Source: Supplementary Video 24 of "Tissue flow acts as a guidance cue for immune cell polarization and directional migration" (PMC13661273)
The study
The authors culture explants of the anterior ventral blood island from Xenopus laevis embryos on fibronectin. EM cells, the first immune cells, migrate within the spreading ectoderm. The authors test what influences their migration.

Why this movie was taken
It belongs to the explant optogenetic experiments, on low fibronectin. Ectodermal cells mosaically express Opto-ILID-p63DH, designed to recruit a RhoGEF to the membrane and induce contraction under 454-nm light. A region of ectoderm behind a moving EM cell was targeted; per the methods, illumination starts at frame 16 and repeats every five frames. Left: inverted-grey confocal view; the EM cell carries a red label (probably membrane RFP, not certain), and the ectoderm is seen in the same channel through the mCherry-tagged construct. Right: computed outline of the segmented EM cell, apparently enlarged; blue marks retraction, orange to red marks protrusion. The printed clock runs from 0 to 598 s. Scale bar 25 µm. The activated region is not marked in the two frames checked.

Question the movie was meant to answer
Does activating the ectoderm behind an EM cell affect its outline, protrusions or direction of movement, and if so, how?

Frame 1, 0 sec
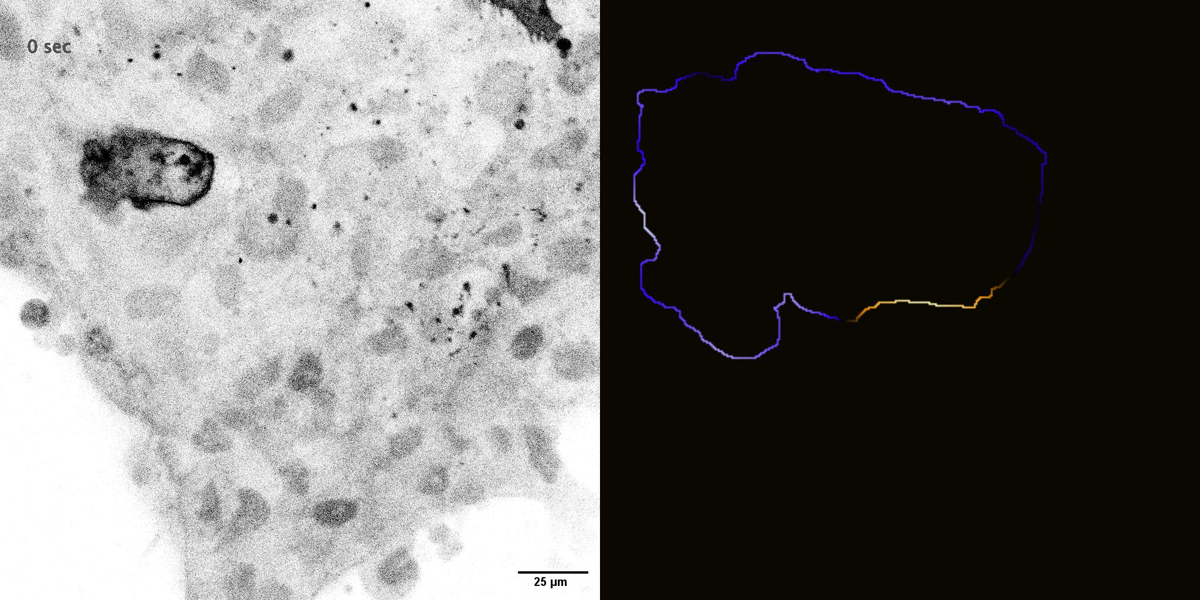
The embryonic myeloid (EM) cell is crawling through a spreading ectodermal sheet, so its surroundings are living, contractile neighbours as well as fibronectin. In migrating cells generally, Rac- and Arp2/3-driven actin assembly pushes the front out, while RhoA and myosin II pull in the rear. The experiment puts RhoA control into the ectoderm instead: 454-nm light should recruit the p63RhoGEF DH domain to the membrane, activate RhoA and raise actomyosin tension. Any EM response would then have to be transmitted from its neighbours, through the shared substrate, direct contact or possibly a secreted signal.

This frame is the baseline, before illumination begins. The EM cell, about 45 µm long, is already asymmetric. One end is broad, ragged and faint-edged, as expected of a thin ruffling lamella; the other is smooth, with a sharp membrane rim and dense internal bodies, probably vesicles or yolk. I would guess the ragged end leads, but one frame cannot show direction. The outline map scores most of the margin as retracting, including the ragged end, with protrusion confined to one flank near the smooth end, so shape and instantaneous edge motion do not yet agree. The ectoderm appears continuous up to its free margin, its nuclei visible through uneven, mosaic mCherry signal.

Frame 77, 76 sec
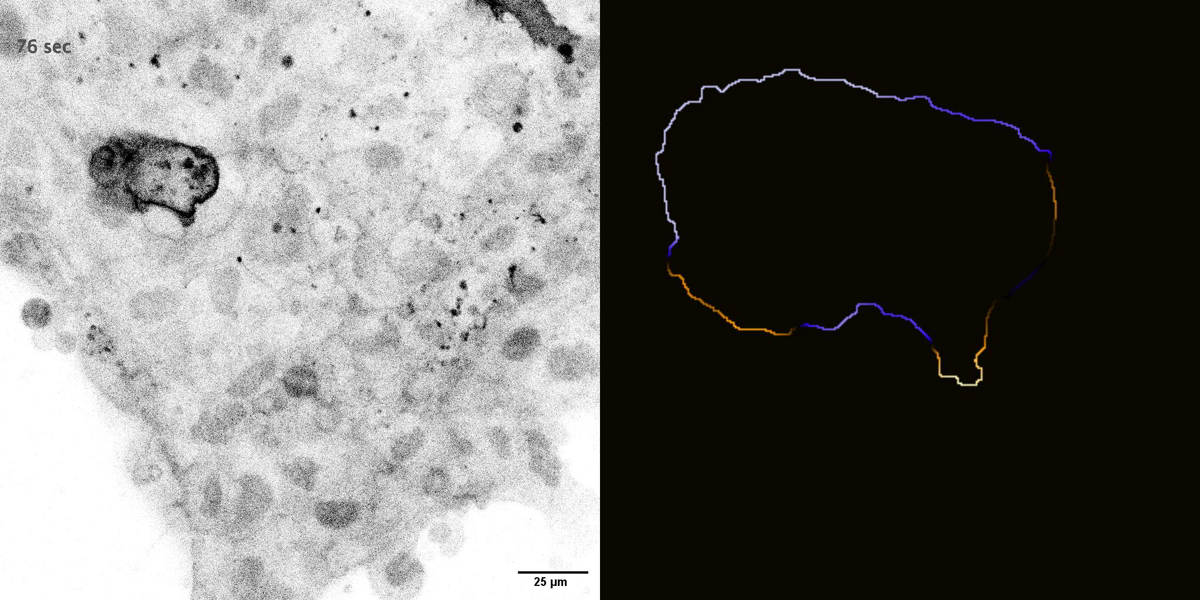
The ectoderm has begun to contract around the target, and the EM cell beside it is shifting its protrusive activity toward that side. The target circle is first marked at 15 s and recurs every 5 s until 70 s. Within seconds of its appearance ectodermal outlines sharpen, also outside the circle, as expected if the mCherry-tagged RhoGEF moves to membranes; iLID recruits with a half-time of about 5 s in HeLa cells (PMC10393062). Fine outlines also appear around pale ectodermal compartments touching the EM cell. From about 25-30 s the sheet, which showed no net convergence before light, moves inward, and by 76 s the lit patch has lost about 10% of its area, more than ectoderm farther away. Timing and place favour RhoA-driven contraction over drift.

A small bulge formed at the corner of the EM cell's smooth end, about 24 µm from the target, by 13 s, so light did not start it. It waxes and wanes, then becomes a knob about 5 µm long, scored as protruding at 76 s, while the ragged end rounds up and mostly retracts. My guess that the ragged end leads now looks doubtful. The cell's 2-3 µm shift is no larger than that of the ectoderm beside its smooth end, so neighbours may simply be carrying it.

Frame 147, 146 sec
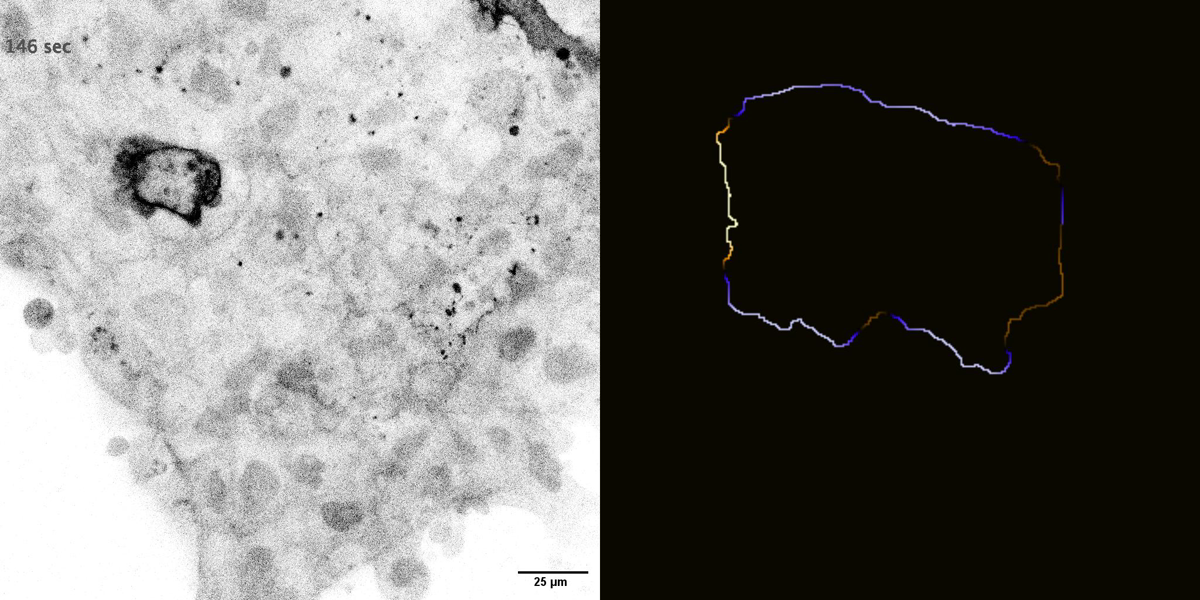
The EM cell is contracting along its long axis, mostly by withdrawing its ragged end. That end comes in by about 8 µm as its outer lobes collapse into a dense, folded fringe, while the smooth end moves only 1-2 µm, so the body shortens from about 46 to 38 µm and the spread area falls by about 15%. A lobe pushes out from the ragged end at 99 s but does not last. This looks more like tail retraction, or the dismantling of an old front, than like crawling. RhoA and myosin II contractility within the EM cell probably drives it.

The knob did not mature into a leading edge. It shrinks by 99 s, then the same corner regrows and subsides before ending as a blunt point, now scored as retracting. Repeated attempts at one corner suggest a persistent weak or actin-active site, already present before light.

The ectoderm keeps converging: landmarks around the target move inward at about 1 µm per minute, and the lit patch is now about 20% smaller than at the start. Ectoderm beside the smooth end travels nearly as far as that end does, so its small advance is probably passive, whereas the ragged end withdraws much farther than its neighbours.

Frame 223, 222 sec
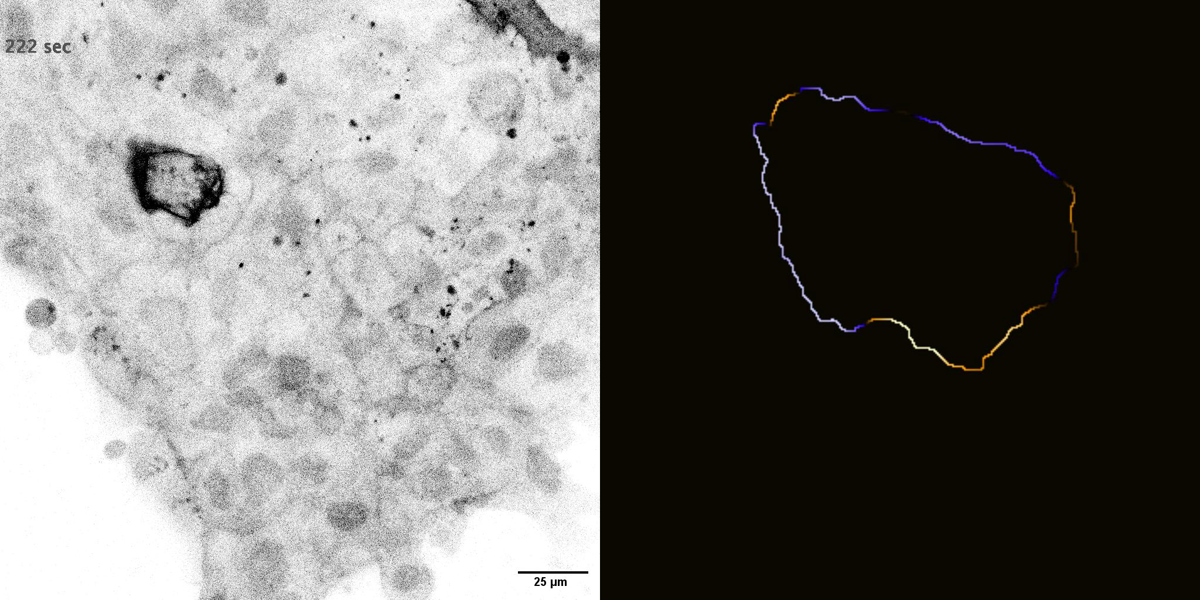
The EM cell is losing most of its ragged end, in pulses. A rounded lobe about 10 µm wide swells from that end by 159 s, splits into overlapping lobes, and a remnant still reaches out at 184 s. Within the next 40 s it withdraws about 9 µm into a thick, dense rim, leaving the body about 34 µm long. Such rapid, rounded growth and recoil resembles blebbing, where myosin II-driven pressure lifts membrane that the cortex then pulls back; short-lived lamellae are possible too. The dense rim is probably membrane folded up as spread area is lost, which is now about a third below its starting value.

The smooth end is not clearly crawling. It is often scored as protruding and shows fine folds by 222 s, but its 1-2 µm advance keeps pace with the ectoderm next to it, including a faint arc that is probably an ectodermal boundary. The persistent corner still stays blunt. Ectodermal landmarks shift only 1-3 µm each, yet they do so toward the target from all sides, and the lit patch has lost about a quarter of its original area. The contraction is therefore real, and it is towing the EM cell's surroundings toward the lit region.

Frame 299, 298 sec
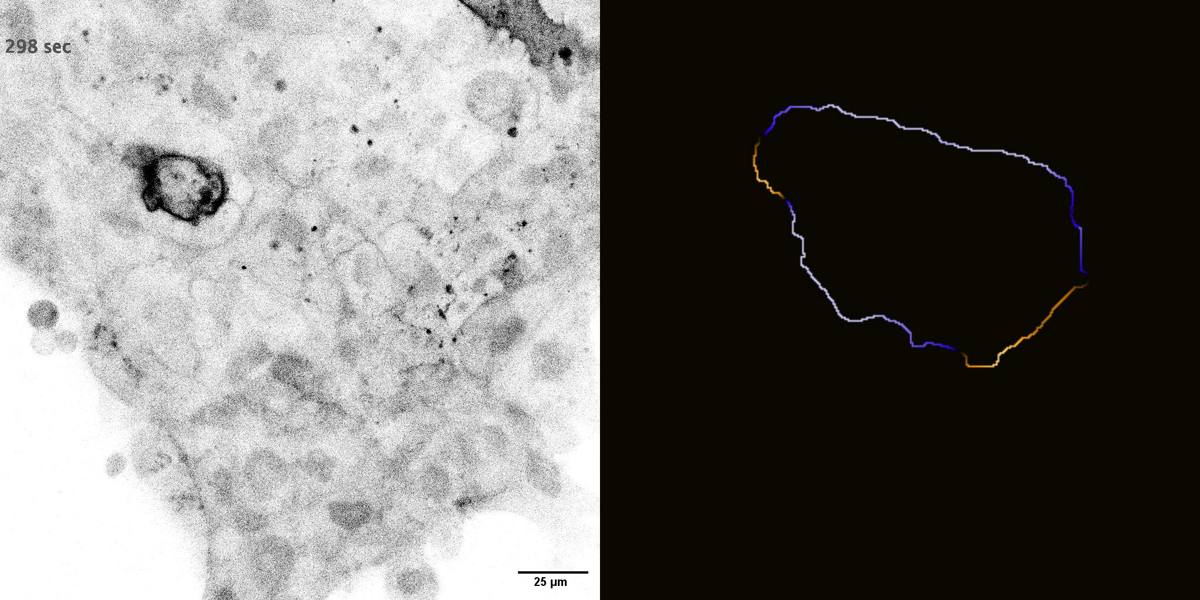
The EM cell keeps making small protrusions at the remnant of its ragged end while the body behind it contracts. The dense rim draws in by another 3-4 µm, and a paler, rounded lobe about 10 µm across becomes distinct beyond it. The tip of this end dips inward by roughly 2 µm at about 285 s, then pushes back out by 298 s. This probably reflects continued blebbing, with cortical contraction pulling the body in and pressure refilling a thin-membraned lobe, but the lobe could also be a weakly labelled remnant still attached to its surroundings.

Near the smooth end, the flank beside the persistent corner is repeatedly scored as protruding, yet it gains only 1-2 µm, about 1 µm more than the ectoderm beside it. The cell is therefore remodelling its surface with little travel of its own. The ectoderm goes on converging at roughly 1 µm per minute, leaving the lit patch about 30% smaller than at the start, so the EM cell is reshaping inside a tissue that is steadily being drawn toward the target. Whether that pull shapes the blebbing cannot be told from this cell alone.

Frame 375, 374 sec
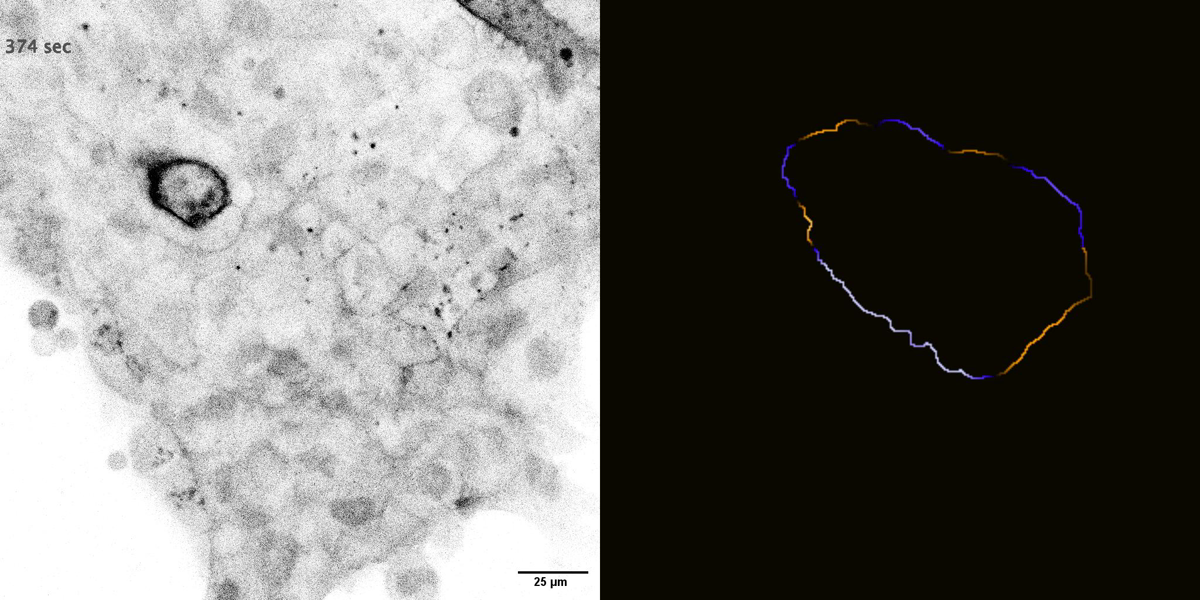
The EM cell is rounding up and compacting, with its cortex apparently tightening over most of the body. The ragged tip draws in by a further 3 µm, and the lobes and folds along the rest of the margin flatten into a nearly continuous dense rim. The pale lobe fades to a blurred smear, probably as it thins, is taken back or leaves the focal plane. Spread area is down by more than 40% from the start. Strong RhoA-myosin II tension combined with weak attachment to low fibronectin could produce this compact shape, and so could crowding by the contracting ectoderm.

Protrusion has not stopped. The flank between the ragged end and the persistent corner alternates between advance and retraction until about 349 s, then mostly retracts; the corner sharpens by about 2 µm near 341-349 s and blunts again. Only the flank from that corner to the smooth end gains a little ground, about 2 µm, barely more than the ectoderm beside it. Directed migration is therefore not yet convincing. Contraction of the lit tissue is: ectoderm beside the former ragged end moves 2-3 µm in the same direction as the EM cell, and the lit patch has shrunk by well over a third.

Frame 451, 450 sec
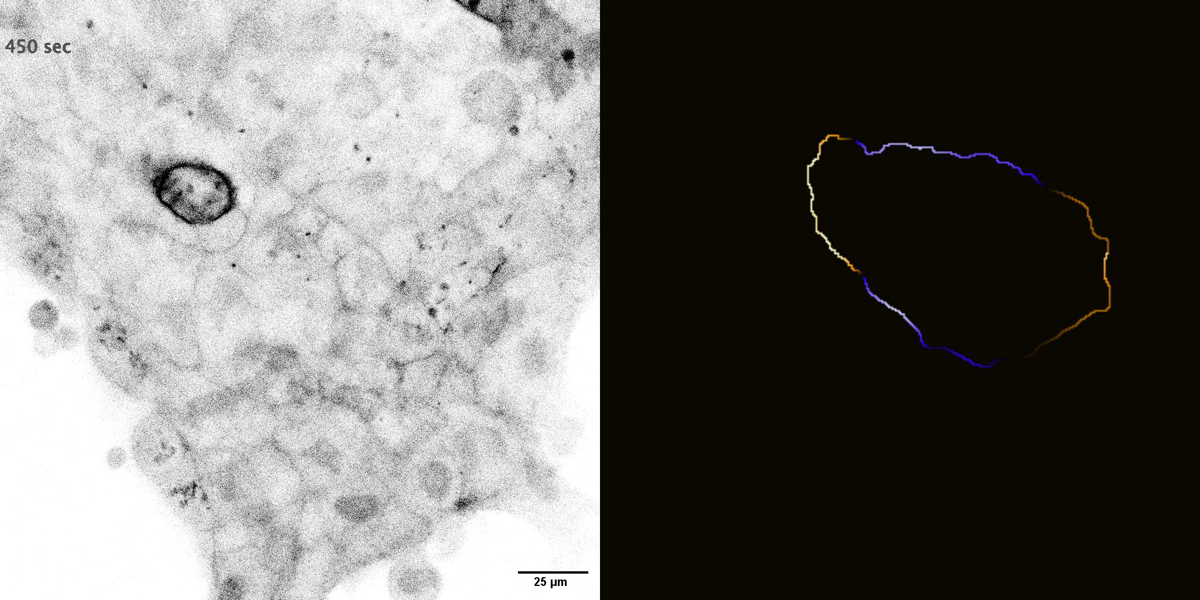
The EM cell is now showing a more consistent polarity: its smooth end is scored as protruding for most of the interval, while the ragged end mostly withdraws. A dense knob, about 6 µm across, bulges from the ragged end near 399 s and merges back into the rim by 425 s, consistent with another bleb being recaptured by the cortex. That end then comes in by roughly 2-3 µm, while the smooth end gains about 2 µm. Ectoderm beside the smooth end moves only about 0.6 µm in that direction and a nearby speck drifts the other way, so this advance is no longer just a ride on the contracting sheet. Slow movement by the cell itself is plausible, though the ragged end is scored as protruding again at 450 s.

The persistent corner, the site that had protruded toward the lit ectoderm, has flattened into an oval margin, probably under even cortical tension. My suggestion of a lasting protrusive site is therefore weaker. The lit patch, now about 40% smaller than at the start, is contracting more slowly, while ectoderm farther out still moves inward at about 1 µm per minute. The EM cell's own advance thus begins as local contraction eases.

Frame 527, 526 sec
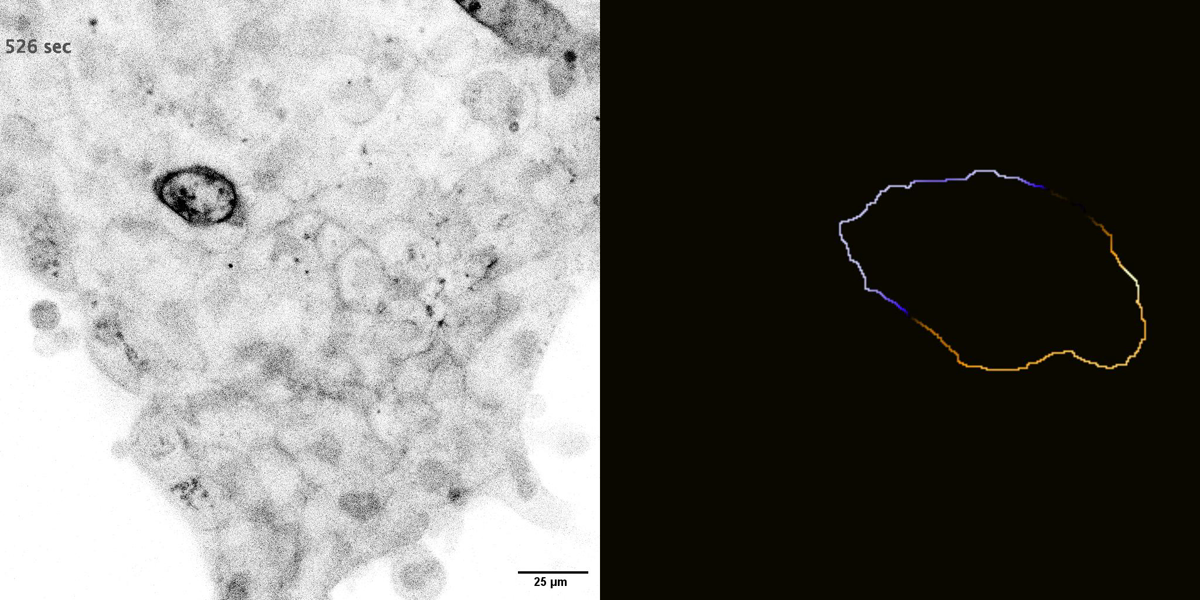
The EM cell is polarising: a new front extends from the smooth end while the ragged end withdraws. By 475 s, a paler lobe has appeared beyond the smooth end's dense rim, and it is still there at 526 s, broader and about 3-5 µm ahead of the former margin. This outlasts the earlier knobs, so I favour an actin-supported lamella, although a stabilised bleb could look the same. The ragged outline recedes by a similar or slightly larger amount, but much of that is loss of its faint fringe. The main body advances only 1-2 µm. Ectoderm beside the front hardly moves along the cell's axis, so the new lobe is the cell's own extension and not tissue carrying it.

Far from the EM cell, over 100 µm away, the ectodermal free margin draws inward and leaves a tapered finger, suggesting that contraction or detachment has spread to the edge of the sheet. The lit patch itself, already about 40% smaller than at the start, scarcely shrinks further, while ectoderm 75-110 µm from its centre still moves toward it. The front appears minutes after illumination began and after most of the local contraction, so a delayed response to the light is possible but timing alone cannot show it.

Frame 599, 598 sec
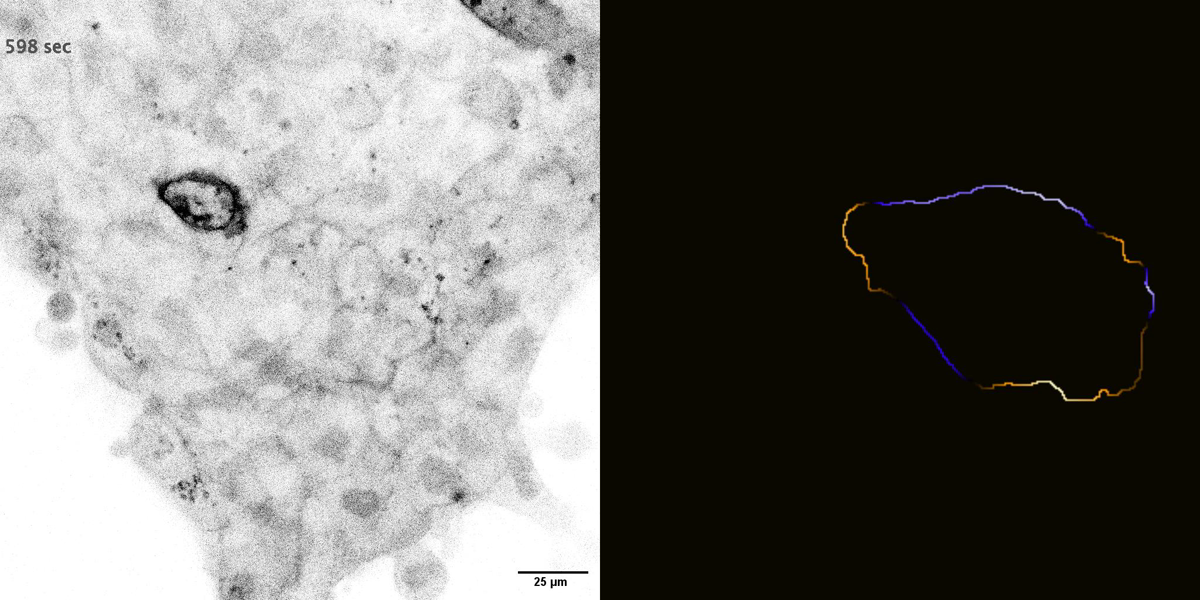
The EM cell is consolidating its new front and becoming teardrop-shaped. The lobe beyond the smooth end, in place for about two minutes, changes from pale and smooth to dense and folded, with small irregular projections from about 562 s. In other cells a bleb is usually retracted over 1-2 minutes (PMC4632591), so this favours an actin-supported, ruffling lamella, though membrane folding onto a stalled bleb is possible. Its leading side gains about 2-3 µm, of which roughly 1 µm matches the movement of nearby ectoderm.

The former ragged end has narrowed into a point, which flickers between advance and retraction but hardly moves. The adjoining flank draws in throughout, probably squeezed by cortical myosin while the tip stays anchored as a tail. Protrusion thus outpaces travel, and the cell lengthens slightly.

Ectodermal convergence is slowing: the lit patch ends at little more than half its starting area, and inward flow falls in most of the sheet. Over the recording the EM cell retracted, compacted and repolarised, and its centre ended about 16 µm nearer the centre of the lit region, partly carried there by the ectoderm. Attributing the repolarisation itself to lit ectoderm needs matched unlit or construct-free controls.

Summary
The EM cell moves by coordinating actin-driven extension with RhoA-myosin II contraction, inside ectoderm that is itself made to contract. At 0 s it was about 45 µm long, with a ragged, lamella-like end, already scored as retracting, and a smooth opposite end. A bulge toward the future target began by 13 s, before the target circle appeared at 15 s.

The ectoderm responded first. Its outlines sharpened within seconds, as expected of RhoGEF recruitment, and from about 25-30 s the sheet converged on the target at roughly 1 µm per minute. The lit patch lost about 10% of its area by 76 s, a quarter by 222 s and over 40% by 598 s, more than ectoderm farther away.

The EM cell lost its ragged end in bleb-like pulses between 76 and 222 s, compacted into an oval by 374-450 s as its spread area halved, and from 475 s built a persistent lobe at the smooth end while the old end narrowed into a tail. Along its axis the smooth end advanced about 18 µm and the ragged end withdrew about 28 µm; ectoderm alongside moved about 7 µm the same way. Part of the displacement was therefore carried by the tissue and part was the cell's own.

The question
Probably yes, by drawing it toward the activated side. After the ectoderm began to contract, the EM cell dismantled the end facing away, compacted and repolarised, and its centre ended about 16 µm nearer the centre of the lit region. If the ragged end led beforehand, as targeting "behind" the cell implies, this is a reversal. In a companion explant movie an EM cell likewise lost a front facing away, built one toward the lit ectoderm and came about 27 µm nearer; in another the retreating front was also lost, though a similar edge reappeared by the end. In a differently prepared control labelled as lacking contraction, the EM cell held its position over 144 s, whereas its contracting counterpart protruded toward the lit side. This movie alone cannot prove cause: it has only 15 s before light, the ragged end was then already retracting, and the stable front formed minutes later. Nothing here shows whether the signal is tension, contact, substrate or secretion.

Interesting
First, the EM cell seems to be carried, then to move itself. Until about 222 s its smooth end advanced about as far as the ectoderm beside it; from 374 to 598 s it advanced about 10 µm while that ectoderm moved about 1 µm. Passive towing and an active response may be separate steps. Myosin inhibition in the EM cell only, with tissue-flow tracking, would test this.

Second, rounded blebs gave way to a lasting lobe. In zebrafish germ cells, the cortical tension of neighbours alters blebbing, and less blebbing goes with more actin-rich protrusions (PMC10110502), so ectodermal tension might bias the EM cell too; this is a guess. Releasing the old front could instead free actin or membrane for a new one. Rac, RhoA and F-actin reporters would help.

Third, contraction spreads beyond the target. Outlines sharpen outside it, and distant free margins draw in between 450 and 598 s. The circle is marked only until 70 s, yet convergence continues for minutes, although iLID recruitment decays with a half-time of about 20 s in HeLa cells (PMC10393062). In MDCK sheets forces rose only in lit regions (PMC5309899). Scattered light, unmarked further illumination, or tension passed between cells could explain it. Traction force microscopy and light-insensitive constructs would separate these.

